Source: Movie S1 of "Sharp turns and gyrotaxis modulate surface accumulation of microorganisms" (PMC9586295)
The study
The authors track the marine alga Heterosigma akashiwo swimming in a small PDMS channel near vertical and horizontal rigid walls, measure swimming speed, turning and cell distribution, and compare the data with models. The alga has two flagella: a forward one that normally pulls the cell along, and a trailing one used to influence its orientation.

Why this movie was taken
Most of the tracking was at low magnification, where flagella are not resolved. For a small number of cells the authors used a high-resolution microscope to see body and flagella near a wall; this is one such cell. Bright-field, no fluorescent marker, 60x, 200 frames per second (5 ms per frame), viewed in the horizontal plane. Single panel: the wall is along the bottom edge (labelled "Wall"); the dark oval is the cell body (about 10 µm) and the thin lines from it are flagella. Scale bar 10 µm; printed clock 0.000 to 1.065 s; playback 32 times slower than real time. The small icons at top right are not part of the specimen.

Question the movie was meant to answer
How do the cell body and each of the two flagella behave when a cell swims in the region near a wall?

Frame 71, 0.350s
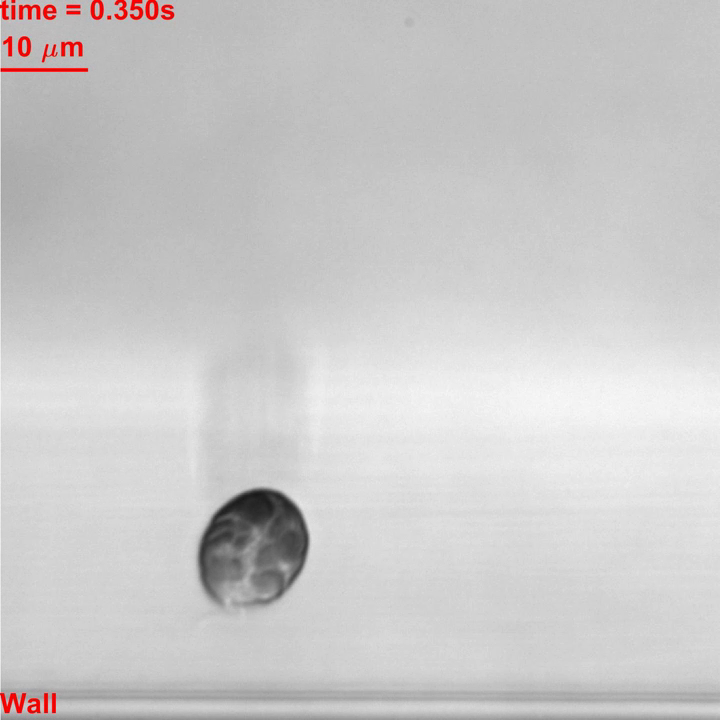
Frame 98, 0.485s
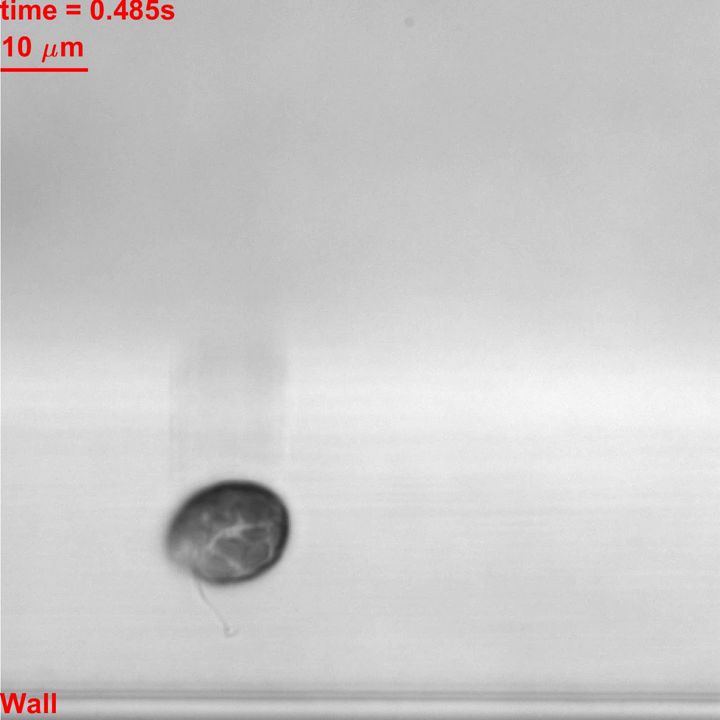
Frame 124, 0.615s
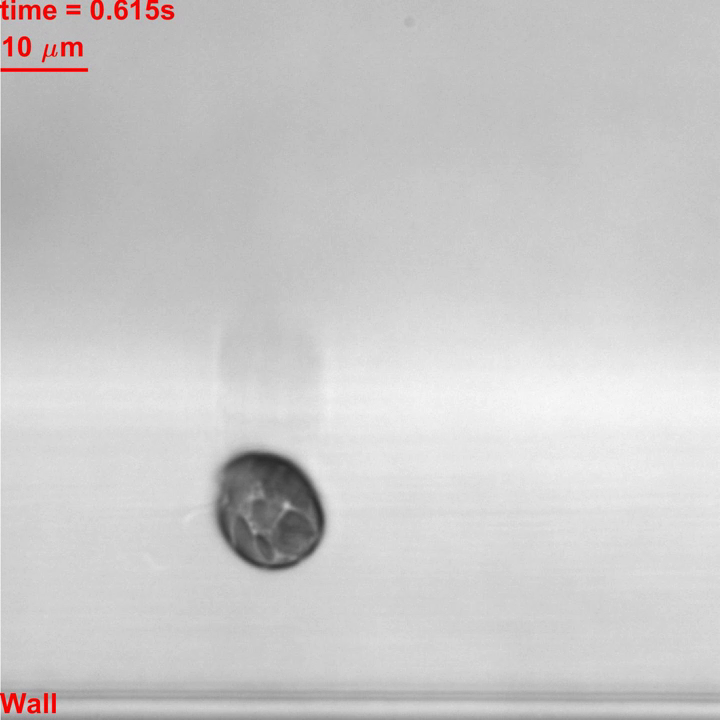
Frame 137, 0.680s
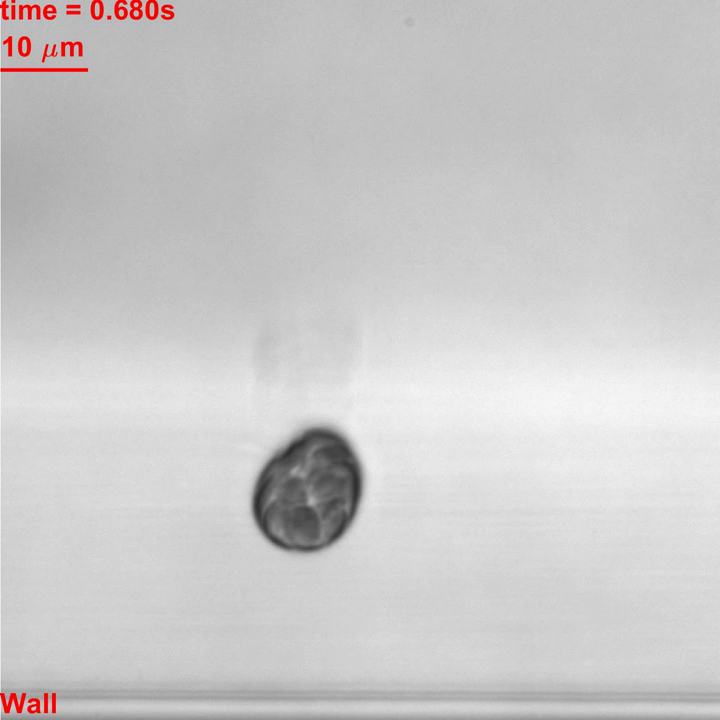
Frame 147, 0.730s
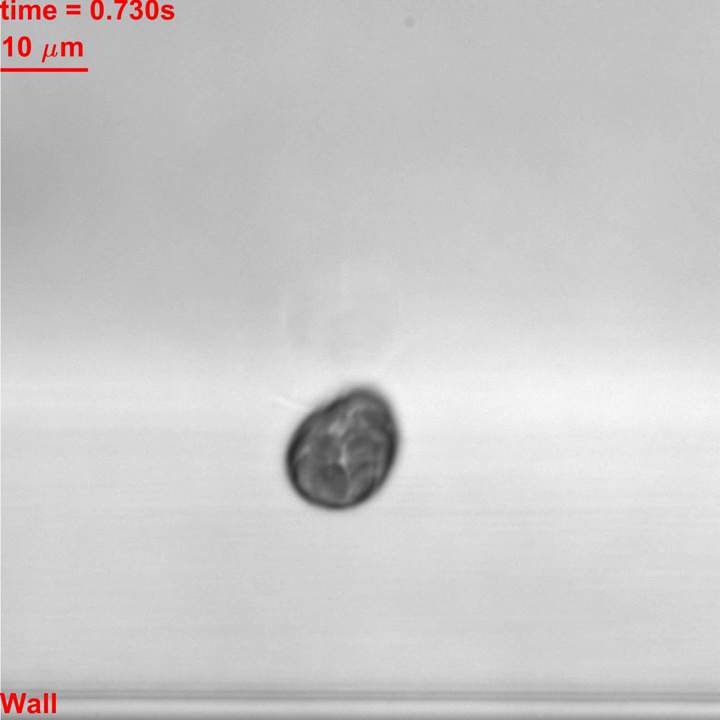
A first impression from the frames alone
The cell backs off and then slides in the direction opposite to the splayed trailing flagellum, as if that flagellum were pushing. Seen: from about 0.395 to 0.530 s the body moves almost straight along the wall-normal, with little sideways shift, while its axis swings from oblique to parallel with the wall. From 0.430 s, when the trailing flagellum is in view, it points toward the wall. From about 0.530 to 0.635 s the body instead moves mainly along the wall, and the flagellum, carried round with the body, points the opposite way along the wall. In both phases the body moves roughly base-first along the flagellum and not along its own axis. Established: a smooth flagellum with base-to-tip waves pushes its base away from its tip. Inference: a push on the flank just behind the front would give both the observed displacement and the observed sense of turning, so one active trailing flagellum could explain retreat and turn together. The notes called it a drag fin and assigned the torque to the unseen leading flagellum. A wave that is small, fast, or close to a multiple of the 200 Hz sampling rate would look frozen. Alternatives: the filament passively streams behind a moving body, or the leading flagellum pulls from outside the focal plane. The same splayed posture at 0.775–0.905 s came with little turning, which argues against a constant push.

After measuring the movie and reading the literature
Alga backs off wall; trailing flagellum not pushing
In one filmed cell, the second of two front-flagellum contacts with a wall was followed by about a quarter second of mostly rear-first and sideways motion, during which the visible part of the other flagellum made far too little force to be the pusher.

What is not shown comes first. This is one cell in one movie. Its front flagellum meets the wall twice, and rear-first motion follows only the second contact, so 'the wall triggers a retreat' rests on 1 of 2 contacts. The front flagellum is not visible while the cell retreats, so what drives the motion was not tested. I also withdraw my earlier argument that the normal beat stops: the 40-60 Hz body wobble is about as strong in absolute terms during retreat as during approach, and drops only later, in frames 113-137.

What is seen: after the second contact the cell moves about 6 µm straight off the wall, then about 6 µm along it. In 40 of 47 frames its velocity is more than 90° from its front, against 0 of 46 on approach, 0 of 28 after the first contact and 0 of 56 on exit. So the first reader was right that the cell is not moving along its own axis in the forward sense. The match to the reversed trailing flagellum is looser: 25-29° in two windows, 44° and 75° in two others, and 81° later in the same splayed posture.

The proposed push is not supported. The force calculated from the traced motion of the visible trailing flagellum is on average about zero, and at most 15%, of what the body needs; its torque opposes the turn. It shows no beat where the same kind of measurement finds the front flagellum's wave, and its line is narrower than a frozen fast wave should give, unless exposure was very short. Retreat starts before it is visible. Against my reading: its direction changes slightly before the velocity does, and the sense of turning would fit a push. Bending in depth, and the frames where it could not be traced, remain open.

The best reading is a held, drag-bearing trailing flagellum with the motor elsewhere, most likely the hidden front flagellum, by elimination only.

The source paper's Fig. 3 follows this cell and reports the rotation, the non-parallel trailing flagellum and its later stillness, but not, in what I opened, the rear-first motion. The nearest paper I opened describes Phytophthora zoospores that halt the posterior flagellum and turn with the anterior one. What is left as new is one brief rear-first episode near a wall in Heterosigma and the small force of its visible trailing flagellum. More cells, filmed faster and focused on the front end, are needed.

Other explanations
A. Trailing flagellum pushes by an in-plane wave, resolved or aliased. For: turning sense; 25-29° alignment in 2 of 4 windows; filament leads velocity by 2-4 frames. Against: force and torque, residual and width, retreat begins 7 frames before the filament is seen, exit control. About 0.07.
B. It pushes by bending in depth, or with its hidden part, or in frames 80-90 and 112-128 where it was not traced. For: contrast changes along it, so it tilts in depth. Against: that change is slow and smooth where visible. Not excluded; about 0.18.
C. Passive streaming. For: roughly antiparallel to motion at 97-106 and 114-130. Against: velocity does not lead the filament; a fairly steady angle to the body through the turn, and it stands across the flow during exit. As a limp filament about 0.05; it also leaves the motor unexplained.
D. Leading flagellum or body pushing off the wall. For: reversal begins just as the leading flagellum is drawn up beside the wall (frames 76-81). Against: motion continues to about 20 µm from the wall. About 0.12 as main cause; may add to the start.
E. Artefact or flow. The grey streak is a processing ghost above the cell; segmentation solidity is 0.93 at 73-81 and 0.99 from 89; 6 µm is far above this. Flow was not measured (speck tracker did not lock), but flow would have to turn 90° within about 10 frames. About 0.03.

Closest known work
PMC9068220 (opened), nearest: Phytophthora zoospores, also heterokont. During a turn the posterior flagellum stops and stays stretched, perhaps adding drag or an anchor; the anterior one, sometimes hidden under the body, changes to power and recovery strokes and rotates the cell. Same: still, extended trailing flagellum while the cell turns. Differs: open-water turns, anterior strokes seen directly; here the anterior is unseen. Left as new: rear-first and sideways motion after one wall contact in Heterosigma, and the small force and torque of the visible trailing flagellum.
PMC9586295 (source, opened): this cell; posture and rotation.
PMC7616082 (opened in passages): octoflagellate alga; contact with one flagellum can trigger a 'shock' with motion opposite to the body axis. Differs: flagella visibly change beat.
PMC10206458 (abstract only): Paramecium backs up on contact, in only about 10% of contacts mechanically triggered; ciliate.

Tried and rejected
Loss of the 40-60 Hz wobble as evidence for a changed gait: withdrawn, absolute power does not fall during retreat (a check against). Slow 7-12 Hz pulses as leading-flagellum strokes: withdrawn, not separable from slowing and reversing. Force estimate with 4-frame steps: redone, since 4 frames equals one 50 Hz period. Lag correlation: favours filament first, but two monotone trends over 20 frames cannot separate cause from effect. Background flow: speck tracker did not lock. Tracing failed at frame 111 and caught a stub at 88; both excluded. Twin-line look of the trailing flagellum in frames 1-13 and 207-213: looks like defocus, but a beat envelope was not excluded; not used. Rotation at frames 80-90 is unreliable (front out of focus).

